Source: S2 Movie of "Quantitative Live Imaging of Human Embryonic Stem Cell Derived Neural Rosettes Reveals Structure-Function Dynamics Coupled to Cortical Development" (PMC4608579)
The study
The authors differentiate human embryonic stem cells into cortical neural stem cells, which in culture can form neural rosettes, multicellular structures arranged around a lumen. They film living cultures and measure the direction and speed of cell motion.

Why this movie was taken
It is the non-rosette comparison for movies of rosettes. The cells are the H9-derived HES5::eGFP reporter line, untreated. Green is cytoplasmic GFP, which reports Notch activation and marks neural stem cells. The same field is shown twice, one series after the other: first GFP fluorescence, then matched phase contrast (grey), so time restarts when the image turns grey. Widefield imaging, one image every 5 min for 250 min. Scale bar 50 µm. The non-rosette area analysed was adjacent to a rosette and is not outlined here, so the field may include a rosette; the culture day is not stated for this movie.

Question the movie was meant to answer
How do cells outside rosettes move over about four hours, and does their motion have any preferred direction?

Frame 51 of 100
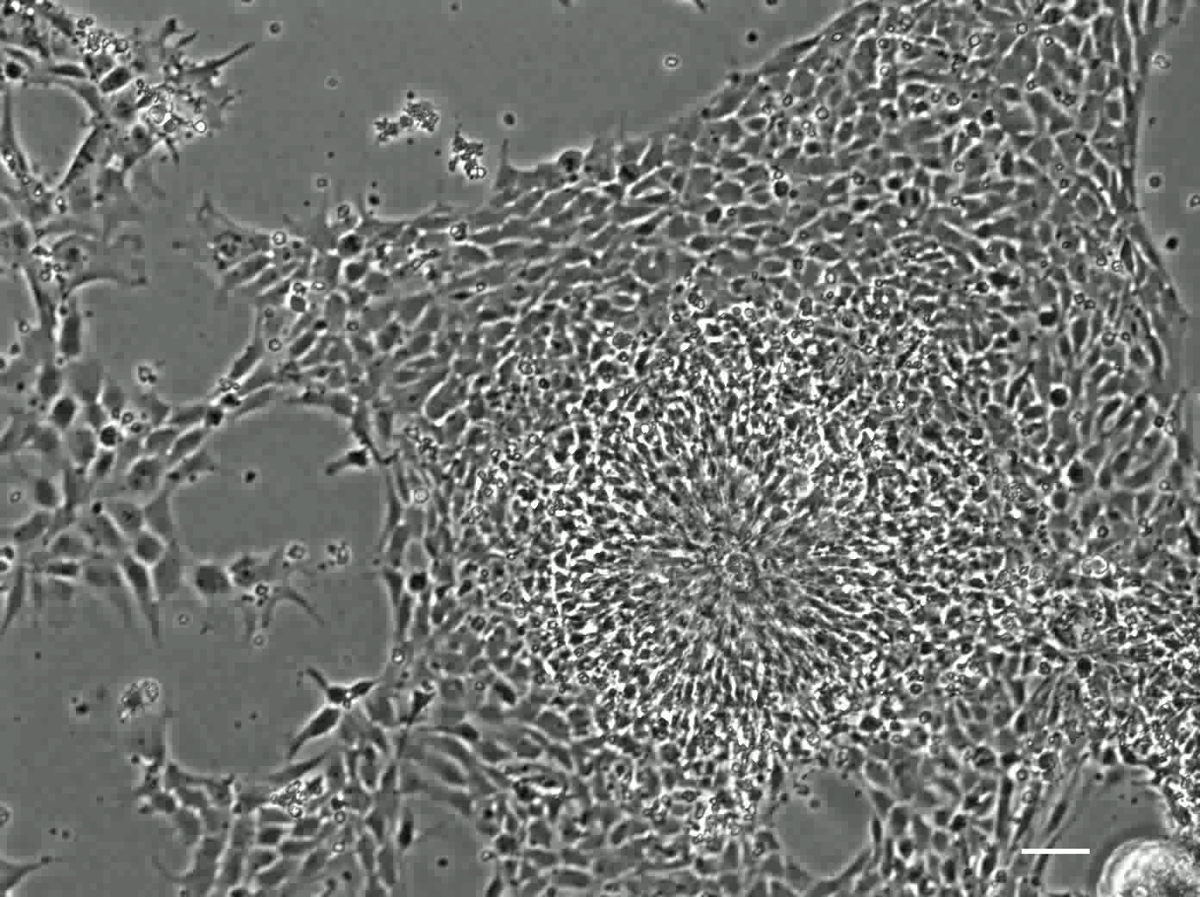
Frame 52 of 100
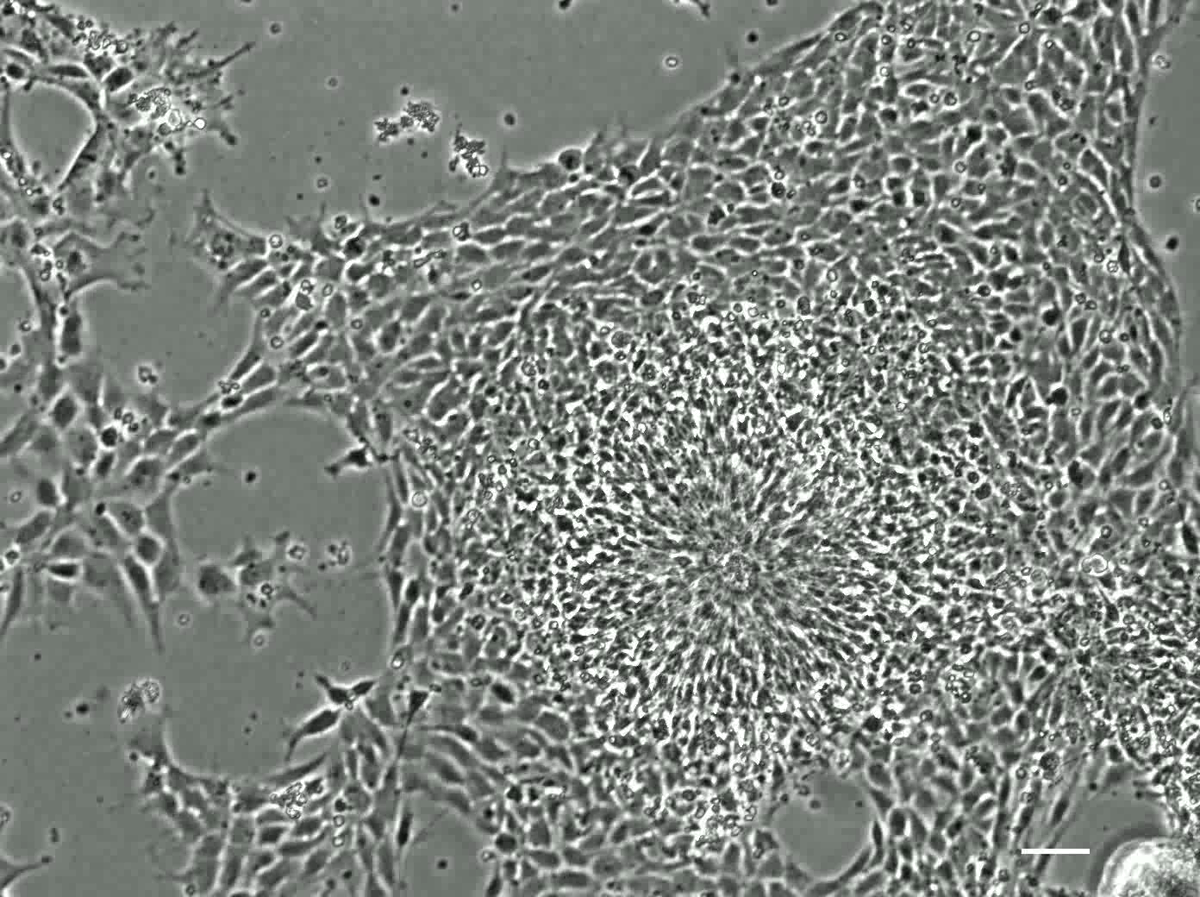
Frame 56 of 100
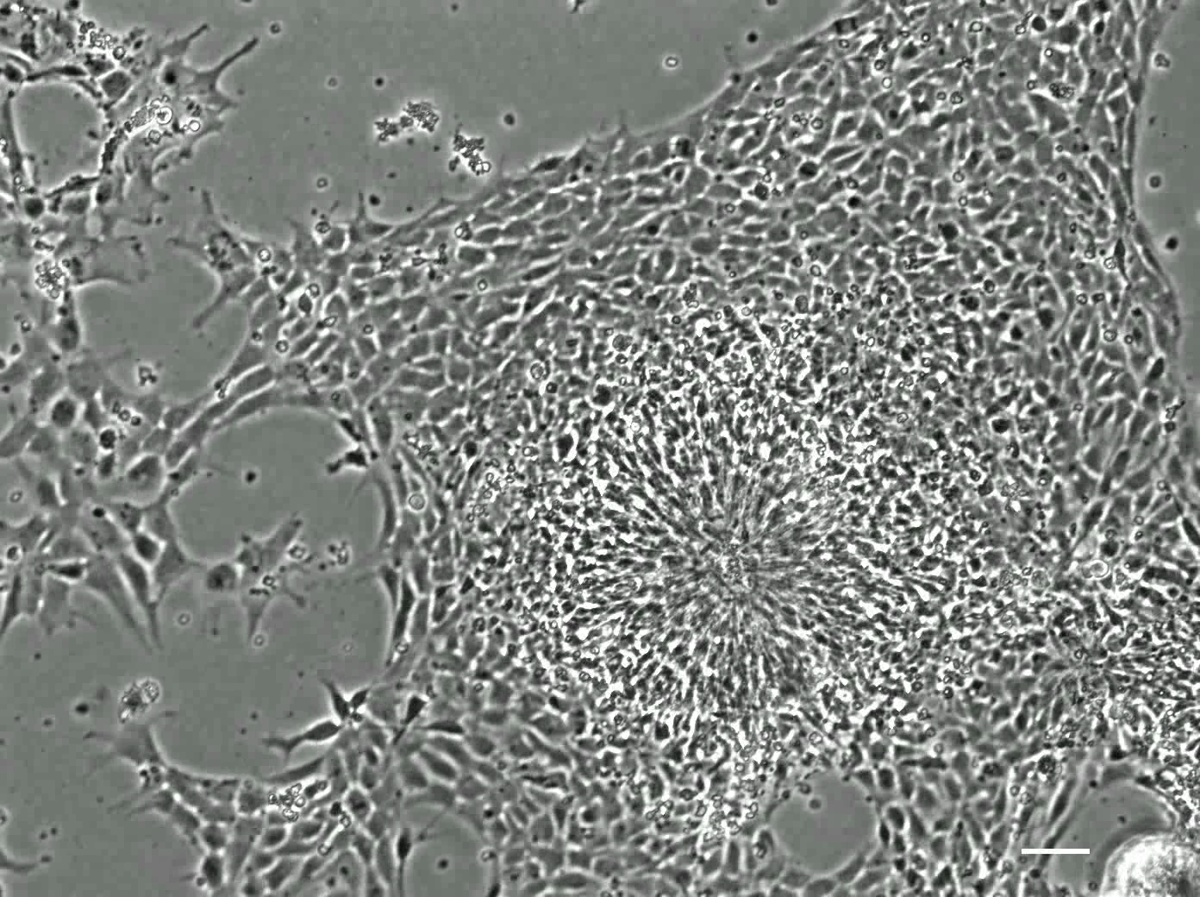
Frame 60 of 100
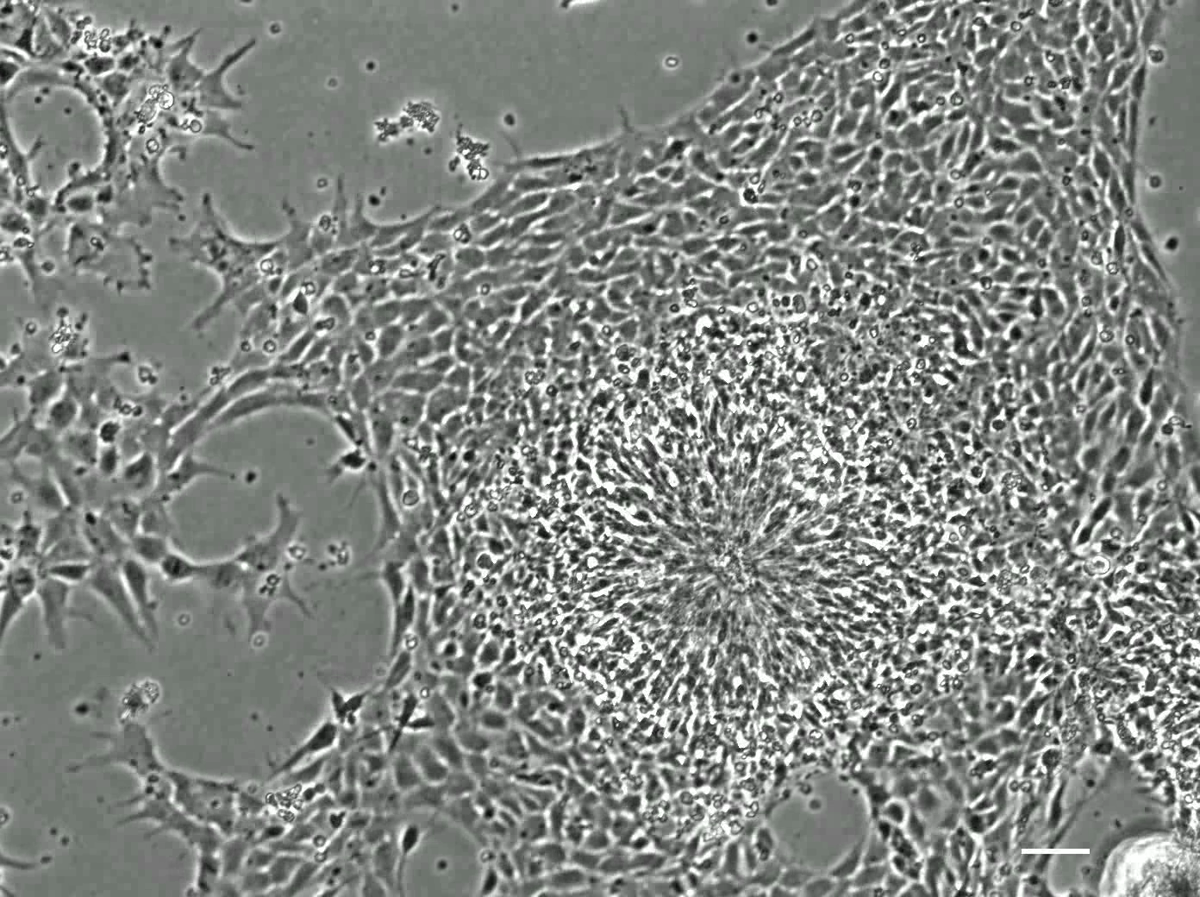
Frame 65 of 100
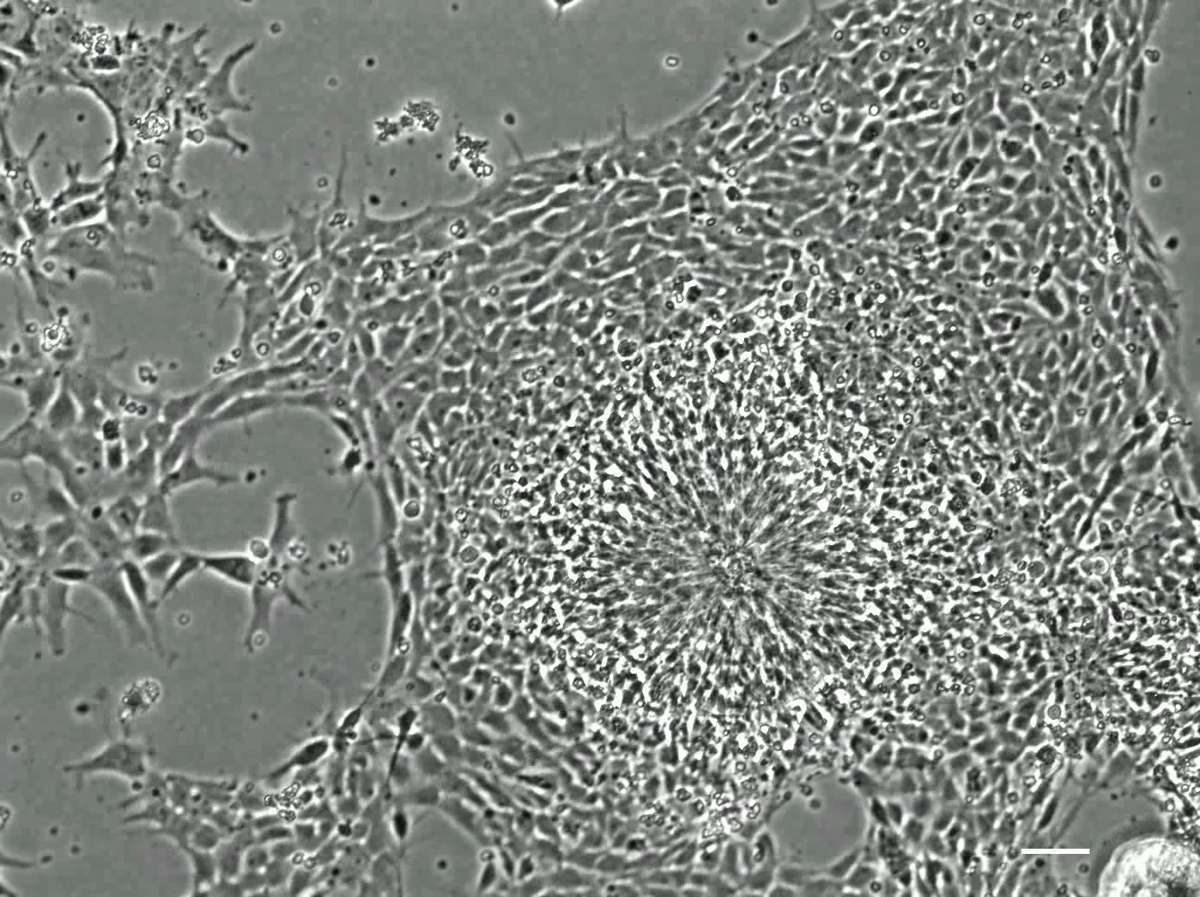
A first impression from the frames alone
A small GFP fan and a phase 'star' fall at the same place, suggesting a miniature rosette at the main rosette's edge. Seen: reporter-positive cells fan around one point in the GFP series (clear around frames 9-26), and a smooth patch with radiating fine processes lies at about the same place in phase (clearest around frames 71-78). Two independent contrasts agreeing makes a focus artefact less likely than the notes assumed. Inference: it could be a new apical focus nucleating among reporter-positive cells, a fragment split from the main rosette, or one being absorbed. How rosettes gain or lose foci is worth filming.

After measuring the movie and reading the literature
A small rosette-like star fades within hours
At one spot beside a large ring of human neural stem cells, a small group of cells pointed at a shared centre, tended to move along lines through it, and lost the pattern before the four-hour film ended, as a miniature rosette or a group leaving focus would.

What is missing comes first. There is no junction marker or z-stack, so a shared apical point is inferred. A blind search of the whole field would find an equally good static coincidence 15% of the time. The GFP motion centre is 45 µm from the star. The time window was chosen after seeing it. The fade was seen at one focus in one movie.

Neural rosettes are stem cells arranged around a shared inner point. The first reader suspected a miniature one on the upper-right flank of a large rosette. Averages of matched times show GFP arms and fine phase processes meeting at the same place, with peaks about 4 µm apart, so the reader's own refutation test is passed. It is the best joint peak of 190 at a 26 µm radius, but not at larger radii.

Motion is a separate test. Around the star it deviates from radial by 37.2° in GFP and 39.2° in phase, where 45° is random. None of 25 other flank sites was as radial, narrowly so in phase; the large rosette gave 24.5° and 33.0°. Shuffled directions never reached these values, and the motion is not radial to the large rosette. Phase motion is best centred about 5 µm from the star.

The orientation pattern is strongest around frames 15-31 in both channels, about 80 minutes, somewhat longer in GFP, and falls to background by about frame 43, while the main rosette stays flat. Motion tracks this only loosely, and phase motion does not clearly fade. Around frames 38-42 two GFP cells round up nearby, one doublet-like; division, and any link to the fade, are untested. GFP sharpness also falls there while phase sharpness does not, so leaving focus is not excluded.

Birth, splitting from the large rosette and absorption are not shown: a weak star exists from the start, and it does not move toward the large rosette.

In S1, seven of seven selected small foci persist; S3 shows none convincingly; S4-S6 were not scored. A second focus in this movie persists.

The source paper does not mention the star in the parts read. Its non-rosette contour in Fig 1B lies beside it, so its result there stands. The nearest paper opened films apical foci forming and splitting within hours (PMC7593581). What is left as new is one fading focus beside a stable rosette. A ZO-1 or PODXL reporter in z-stacks over a day would settle it.

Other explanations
1. Focus or stacking (about 0.3 for the fade): GFP sharpness at the site falls 0.0051 to 0.0027 while five control discs are roughly steady. Against: phase sharpness there hardly changes (0.039 to 0.038), main-rosette scores are flat, and GFP sharpness was already falling while the star strengthened. Not excluded.
2. Chance alignment of crowded cells (about 0.2): blind p=0.15, chosen time window, displaced GFP motion centre. Against: motion in both channels beats 25 of 25 flank sites and all shuffles.
3. A fragment of the main rosette (about 0.1): GFP's motion centre lies toward the main rosette. No bridge or migration was seen, and no dedicated test was run.
4. Being absorbed (below 0.05): the GFP peak drifts about 13 px away from the main centre.
5. Main-rosette motion spilling over: not supported, 45.5° relative to its centre.
6. Duplicate frames: none. Compression blocks degrade dim GFP but cannot make a matching phase star.

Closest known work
Nearest, PMC7593581 (opened): human NPC rosettes with Lifeact- and PODXL-GFP; several apical foci form within hours and some radial domains split into secondary rosettes. Same: hour-scale focus dynamics. Differs: freshly cut colonies, real apical markers, gain and splitting; no fading in the passages read. Left as new: a single focus beside a stable rosette whose pattern fades.
PMC6205811 (opened by keyword): N-cadherin polarization foci precede and coexist with rosettes; fixed stages over days.
PMC4608579 (source, opened): radial motion in mature rosettes.
PMC10448396 (opened by keyword): review; nothing matching in the passages returned.
PMC10247533 (abstract only): mouse axial mesoderm rosettes coalesce.

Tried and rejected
Single-channel 10-frame scoring was too noisy. Joint peak (860,778) is the edge of a cell-free hole. The second focus (1079,660) is a persistent phase star with compression-limited GFP; its phase motion deviation is 40.5°, near the low end of the flank sites. S3 candidates did not look like stars. Spill-over of main-rosette motion was not supported.

